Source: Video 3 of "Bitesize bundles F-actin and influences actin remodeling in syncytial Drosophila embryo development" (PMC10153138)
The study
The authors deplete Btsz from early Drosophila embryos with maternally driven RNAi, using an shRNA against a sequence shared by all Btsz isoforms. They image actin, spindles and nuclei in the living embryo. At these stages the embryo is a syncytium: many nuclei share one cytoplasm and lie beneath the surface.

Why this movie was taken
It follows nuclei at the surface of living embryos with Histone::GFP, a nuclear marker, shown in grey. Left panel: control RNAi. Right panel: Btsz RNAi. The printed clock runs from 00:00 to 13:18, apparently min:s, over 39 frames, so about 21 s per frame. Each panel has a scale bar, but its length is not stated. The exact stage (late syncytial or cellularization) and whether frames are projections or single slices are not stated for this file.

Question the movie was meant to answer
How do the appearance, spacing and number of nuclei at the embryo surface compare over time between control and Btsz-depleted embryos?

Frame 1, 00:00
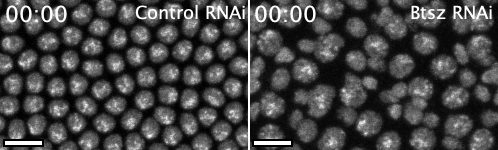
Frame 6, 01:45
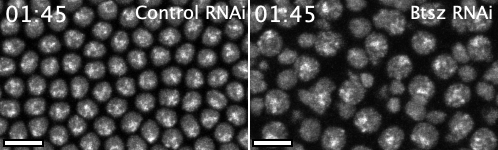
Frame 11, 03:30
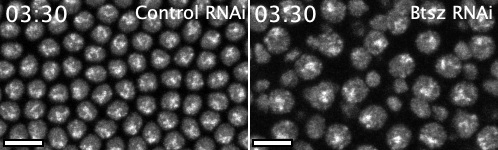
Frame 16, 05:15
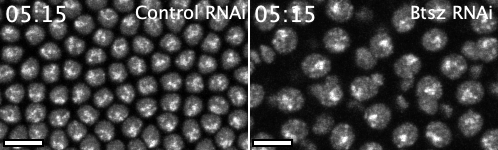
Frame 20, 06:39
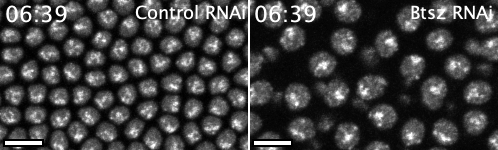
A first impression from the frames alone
Size-selective, staggered loss of small nuclei while the large class stays intact. Seen: about 30 small nuclei shrink or dim one by one until almost only large nuclei remain. The large nuclei keep their number, width and bright chromatin, and controls lose none. Established: in fly embryos, nuclei damaged by faulty division can be dropped from the cortex. Inference: a sorting process acts on individual nuclei rather than on the whole layer, probably inward loss. The movie shows no depth, so a slow plane change above a second, deeper set of small nuclei is a real alternative.

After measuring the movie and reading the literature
Smaller, smoother nuclei vanish; enlarged nuclei stay
In one Bitesize-depleted fly embryo, about 20 smaller, smoother nuclei left the imaged layer one by one within about ten minutes, while all 17 enlarged nuclei that could be followed to the end stayed.

The early fly embryo can drop defective nuclei from its surface into the interior, called nuclear fallout. The first reader saw small nuclei vanish singly from a Bitesize-depleted embryo while large ones stayed, and suspected sorting of individual nuclei. The movie has no depth, shows one embryo, and cannot test what causes a nucleus to leave.

The loss pattern holds. All 17 large nuclei that could be followed to the end stayed, and four more drifted out of view. All 21 informative small nuclei disappeared, 20 if one doubtful seed is dropped. Losses were staggered, each lasting about 105 s, and followed neither position nor nearest neighbour. The control lost none.

I chose those classes by eye, so I also measured frame 1 automatically, with a size cut taken from the control. At the middle threshold 10 of 10 wide nuclei stayed and 12 of 12 others were lost; the two other thresholds gave two exceptions each. A cruder width measured from intensity peaks separated the fates poorly (AUC 0.74), probably because peaks fall on bright chromatin spots. Smoothness separated the fates as well as size did. Size is thus a companion of fate, not a shown cause. Survivors are about 30% wider than control nuclei and lost ones are at or below control width, which replaces my earlier estimate that they were equal.

Inward loss is most likely, at about 85%. In the paper's Figure 3E, one smooth, narrow nucleus sinks within 260 s past wide, bright-spotted neighbours, and in the movie large nuclei keep their width and total signal. A plane shift over an already fallen layer remains possible at about 12%, and some nuclei may look small because they are already sinking. Two images speak against a strict size rule: one narrow, bright-spotted nucleus remains high in Figure 3E, and a fixed depleted embryo in Figure 3D keeps mostly ordinary-sized nuclei.

The paper cites this movie for massive fallout, shows a falling nucleus and plots halved density. I found no comparison of size with fate in the passages, figures and supplement pages opened. The nearest outside result is heat-stressed embryos, where arrested products of failed divisions are expelled individually; Wolbachia-affected embryos behave similarly. Ploidy differences that change nuclear size are known in maternal haploid embryos.

What remains is an unremarked regularity within a known process, in one embryo. Whether the wide survivors are undivided or higher-ploidy nuclei is untested; I give that about 15%.

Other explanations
1. Movement of focal plane or surface over a deeper, already fallen layer: about 12% as the main cause. For: no depth; Fig. 3E has deep small smooth nuclei already at 0 s; unequal depths would stagger losses; large nuclei's bright spots intensify. Against: large nuclei keep width and summed signal (median 1.01); control brightens too; no spatial gradient; the Fig. 3E nucleus sinks relative to neighbours. Not excluded by the movie alone.
2. Small, smooth appearance is partly a consequence of already sinking (cut near an end, out of focus): about 40% as a substantial contributor. For: lost nuclei are dimmer and smoother; dimmer ones tend to go first. Against: nuclei 27 and 35 hold their width for many frames before fading; deep nuclei are narrow in side view.
3. Chromatin state or damage, not size, decides: cannot be separated; AUC 0.94-0.99 for texture.
4. Fusion into large nuclei: under 3%; no lasting gain in large signal, although some outlines overlap.
5. Degradation or bleaching in place: under 5%; large and control nuclei keep signal, the Fig. 3E nucleus sinks intact.
6. Survivors widened by vacated room: under 10% as main cause; already wide in frame 1.

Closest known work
Nearest outside paper, PMC13197460 (opened, passages): flies at 29 C; nuclei are lost singly or in adjacent pairs, largely after failed divisions, with DNA damage response and arrest while normal neighbours stay. Same: individual inward loss up to cellularization. Differs: in the cycle 11-13 example the arrested nuclei are larger than the neighbours' daughters; no retained enlarged class found in passages read.
PMC10153138 (opened): source paper; fallout and density reported, no fate by size found.
PMC9507124 (opened, passages): Wolbachia incompatibility; products of defective divisions recede, citing Sullivan 1990; detach from centrosomes. No size rule found in passages read.
PMC5374399 (opened, passages): maternal haploid; collisions give 1n-3n nuclei, size follows ploidy and density, surface nuclei eliminated; no size-dependent elimination found.
Left as new: only the association of size and chromatin texture with fate, and its timing, in one Btsz embryo.

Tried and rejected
Otsu/watershed counts with border clearing: merged nuclei and made large counts appear to fall 21 to 15; replaced by seeded tracking. Three apparent small survivors were labels captured by entering large nuclei. Claim that lost nuclei are control-width: withdrawn after area-based measurement. Peak-centred blind width check: weak (AUC 0.74), reported. Smaller-first trend: not significant for area without the doubtful seed (p 0.07). Spatial wave, repeated frames, fusion: not found. DNA content not attempted because depth is unknown.

